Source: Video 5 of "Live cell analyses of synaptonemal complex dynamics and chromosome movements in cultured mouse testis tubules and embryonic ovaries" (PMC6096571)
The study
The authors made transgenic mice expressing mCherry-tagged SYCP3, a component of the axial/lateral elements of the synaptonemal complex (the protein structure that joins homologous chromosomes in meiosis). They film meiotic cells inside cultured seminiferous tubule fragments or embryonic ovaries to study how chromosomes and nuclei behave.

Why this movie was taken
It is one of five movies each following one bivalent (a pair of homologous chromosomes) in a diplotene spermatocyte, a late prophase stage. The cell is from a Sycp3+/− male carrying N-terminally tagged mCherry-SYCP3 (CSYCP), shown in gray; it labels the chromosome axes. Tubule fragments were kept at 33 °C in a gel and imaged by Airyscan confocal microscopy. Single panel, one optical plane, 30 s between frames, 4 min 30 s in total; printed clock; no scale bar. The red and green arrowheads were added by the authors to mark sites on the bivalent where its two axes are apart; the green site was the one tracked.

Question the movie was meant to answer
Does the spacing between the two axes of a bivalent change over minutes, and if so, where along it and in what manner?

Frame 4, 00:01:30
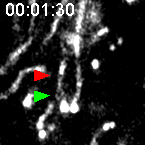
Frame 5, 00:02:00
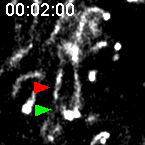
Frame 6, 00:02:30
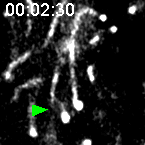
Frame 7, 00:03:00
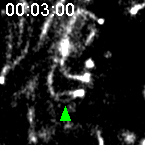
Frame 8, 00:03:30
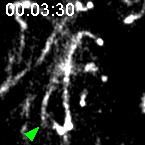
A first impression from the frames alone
A short split stays beside a joined, probably centromeric end while the arm bends and straightens. Seen: the strand is one thin line at 0:30 and ambiguous at 1:00. From 1:30 it divides into two dim limbs behind the swelling, plainest at 3:00 and 4:00. The fork survives a large swing and does not visibly run up the arm. Known: centromeres are among the last regions to desynapse in mouse. Inference: local desynapsis is bounded by a joined centromere on one side and something resistant on the other (remaining SYCP1, a chiasma or cohesin). Early closure or opening within 30 s is possible, but an existing loop turning face-on could look the same.

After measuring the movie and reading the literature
Chromosome pair unzips just behind its joined end
In one living mouse sperm precursor cell, a short stretch of one paired chromosome shows two strands right behind its bright, single-looking end in six of ten frames while the chromosome swings about; the source paper already marks and plots this split.

Untested first: with one plane and one colour, nothing here can separate an opening split from a turning one, identify the end as a centromere, or show what limits the fork.

In diplotene the two homologous chromosomes lose their synaptonemal complex and their axes part. The first reader noticed a short split directly behind the bright end of one bivalent.

The split is real. I straightened the arm from its swelling and looked for two transverse peaks. Two limbs are resolved in 6 of 10 frames, 1:30 to 4:00, in 91-99% of jittered traces, at most 0.46-0.65 um apart. They are not resolved at 0:00, 0:30 or 4:30, and 1:00 is unreliable. The rest of the arm gave none and the neighbouring strand essentially none, in 10 of 10 frames. The method finds the obvious loop in Video 6. The fork is not static: its projected distance from the swelling rises from 0.46 um at 1:30 to 0.84 um at 2:00, then is 0.84-0.99 um to 4:00, through the swing at 3:00.

The plainest reading is ordinary local desynapsis beside an end that still looks associated. By eye, 3 of 4 sister movies show a split beside a bright end at some time; Video 9 is interstitial. But close-ups count against a lasting joined boundary: in Video 6 the end looks double at frames 2, 3 and 10, and in Video 8 it opens to a U from frame 7. Fixed-cell work fits the layout: mouse centromeres carry paddle-like SYCP3, are among the last sites to desynapse, and often keep SYCP1 even when desynapsis began beside them (also 23). That this end is the centromere remains inference.

Opening early in the movie is not established. The green site is already a dim gap at 0:00, as an edge-on loop with one limb out of plane would be. The authors also measured in one XY plane. A less likely rival is that the two long strands are homologues and the small split separates sister axes; the spacing seems large for that.

The paper reports the observation. Desynapsis progressed from the green site but not the red, was discontinuous and may halt. Fig 7a shows the fork at 4:00; Fig 7f plots the length rising to about 0.85 um by 3:00, then levelling. Fig 5 adds only a still. What the passages leave unstated is a single bivalent's split seen through one swing. I score it as in the source paper, with low interest.

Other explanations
1. A split already present at 0:00 and only turned face-on later (about 45% for the timing; compatible with the main explanation). FOR: the green site is already a dim gap at 0:00 and 0:30, summed signal 388 and 404-443 against about 530-815 along the arm at 0:00-0:30; the two-limb zone at 3:00 and 4:00 gives about 446-583. One limb out of plane would look like this. The swing at 3:00 shows reorientation. AGAINST: projected length grows from 1:30 to 2:00, which tilt could also produce. Untested without 3D.
2. Split sister axes of one homologue, the two long strands being the two homologues of one bivalent (about 12%). FOR: the strands converge at the top and look like a Y at 3:00; split sister axes at associated centromeres are known in fixed cells. AGAINST: spacing near 0.6 um is large for sister axes (inference), the authors treat the left strand as the bivalent that desynapses, and a bright body hides the apparent junction.
3. A second chromosome supplies a limb (about 10%). FOR: another strand comes near at 1:00 and 2:00. AGAINST: both limbs join the same two points in several frames while the arm bends.
4. Noise or display artefact (under 5%). AGAINST: controls in a check.

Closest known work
PMC6096571 (source; opened): same bivalent, same site, split length plotted over time. It lacks the centromere reading and an orientation check.
PMC3386176 (Qiao et al; opened), nearest independent paper: fixed mouse spermatocytes; centromeres and nascent chiasmata are the last sites to desynapse, SYCP1 often persists at paired centromeres even when desynapsis began adjacent to them, centromeric SYCP3 forms paddles. Same configuration, fixed and with markers.
PMC3386160 (Bisig et al; opened): SYCP1 and other complex parts persist at paired centromeres in diplotene. Same principle, fixed.
PMC3386197 (commentary; not opened, title only).
Left as new: only that, in one bivalent, the split is resolved in successive frames before, during and after a swing.

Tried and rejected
- Using the brightest bead on the arm to ask whether the fork moves up the arm: bead not reliably identified at 3:30 and 4:00; no claim.
- Using summed signal to decide whether the split existed at 0:00: clipping and saturation prevent a verdict.
- First positive control in Video 6 gave almost no hits because the window was narrower than the loop; repeated wider.
- The neighbouring-strand run crashed at frame 8; completed in a check.
- The two-peak result at 1:00 (55%) is not used.
- A stably joined end as a general rule: rejected after the close-ups of Videos 6 and 8.

